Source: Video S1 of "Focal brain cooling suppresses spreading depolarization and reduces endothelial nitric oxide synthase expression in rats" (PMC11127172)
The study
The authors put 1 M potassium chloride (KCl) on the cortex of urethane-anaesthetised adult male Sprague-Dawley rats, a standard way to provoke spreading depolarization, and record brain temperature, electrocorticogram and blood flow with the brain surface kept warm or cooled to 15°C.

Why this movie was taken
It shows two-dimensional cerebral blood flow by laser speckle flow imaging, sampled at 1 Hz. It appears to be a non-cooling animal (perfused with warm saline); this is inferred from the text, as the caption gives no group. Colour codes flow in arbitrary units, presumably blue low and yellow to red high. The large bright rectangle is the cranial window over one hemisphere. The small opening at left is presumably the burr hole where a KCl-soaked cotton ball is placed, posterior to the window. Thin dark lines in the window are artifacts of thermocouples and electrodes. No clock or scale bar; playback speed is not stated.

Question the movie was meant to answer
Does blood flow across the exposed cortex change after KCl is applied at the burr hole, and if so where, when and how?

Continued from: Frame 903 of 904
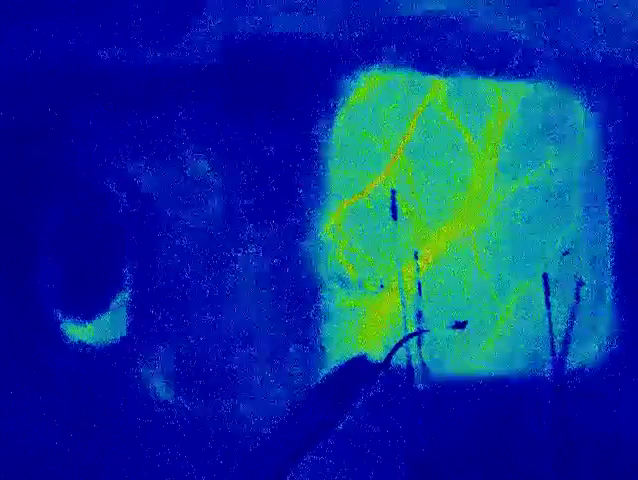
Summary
Cortical cells keep their membrane potential by pumping ions, and arterioles adjust blood supply to match. KCl at the posterior burr hole probably depolarizes cells beneath it until a spreading depolarization moves through grey matter. Speckle shows only the vascular response. Times are frame numbers because playback speed is unknown; each frame probably spans several seconds, since spreading depolarization in cortex travels only a few millimetres per minute (PMC6856663).

The cortex began perfused, with no moving front (frame 1). By frame 63 a hyperaemic wave had crossed from posterior to anterior cortex, and by 69 flow was below its starting level over most of the window. Nineteen further posterior surges follow (the second at 87, the last near 875), usually 25 to 60 frames apart, probably as tissue regained its ion gradients. Arterioles probably dilated with each wave and then returned to an oligaemic state. That state is set by the first wave and does not visibly deepen with repetition; posterior flow partly recovers in the last fifth of the movie. In other rats, too, recurrent waves ride on oligaemia left by the first and still dilate arterioles (PMC6856663). The narrow pial vessel accelerated with or just before posterior tissue and the broad trunk later, fitting arterial supply and venous drainage. The movie ends in a lull (903).

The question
Yes. After the probable KCl application (handling at the burr hole near frames 23 to 35), flow across the exposed cortex rises in repeated transient waves, starting posteriorly and moving forward, with low flow between them. Frames 1, 63, 87 and 97 show this best; 113 to 903 show repetition with variable entry and reach. Signal between the burr hole and the window tends to rise a few frames before the posterior window does, which supports an origin at the burr hole. At any one place the rise lasts about 10 frames, and it reaches the anterior cortex roughly 8 to 16 frames after the posterior. Most waves cross. Anterior rises are weak or absent after four posterior surges (381, 406, 749, 875). No clear initial dip appears.

The movie answers where and how clearly, but when only partly: the KCl moment is inferred from handling, which recurs later, and speed cannot be measured without a scale and clock. Brief, simultaneous signal changes outside the window obscure some amplitudes. Without a control or electrical trace, KCl as cause and depolarization as trigger remain inferences.

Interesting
1. Waves do not always enter alike: some start in one posterior corner (87, 113, 183, 411), others along much of the edge (155, 487, 697), and others on the edge away from the corner (381, 589, 749). Tissue nearer the burr hole tends to brighten on the matching side first. Patchy refractoriness or shifting initiation sites could explain this; KCl-evoked waves are known to spread unevenly (PMC7393358). I am fairly sure of the variation, but not the cause. Imaging a K⁺ or voltage reporter from burr hole to window would test it.

2. The anterior response can fail without the posterior one weakening. At 381, 406 and 749 both are weak, but at 875 the hyperaemia is as strong as ever up to the trunk and most anterior tissue beyond it does not rise. The depolarization may stop short, or anterior arterioles may dilate less. I am fairly sure of the failures. Anterior electrodes recording DC potential alongside calibrated flow would separate these.

3. The fine branch and parts of the trunk quicken with different tissue territories, and the trunk can stay fast after tissue dims (503). This suggests separate venous drainage, so vessel signals may lag the local wave. I am moderately sure for the trunk, less so for the fine branch. Tracking labelled red cells would reveal flow direction and vessel identity.

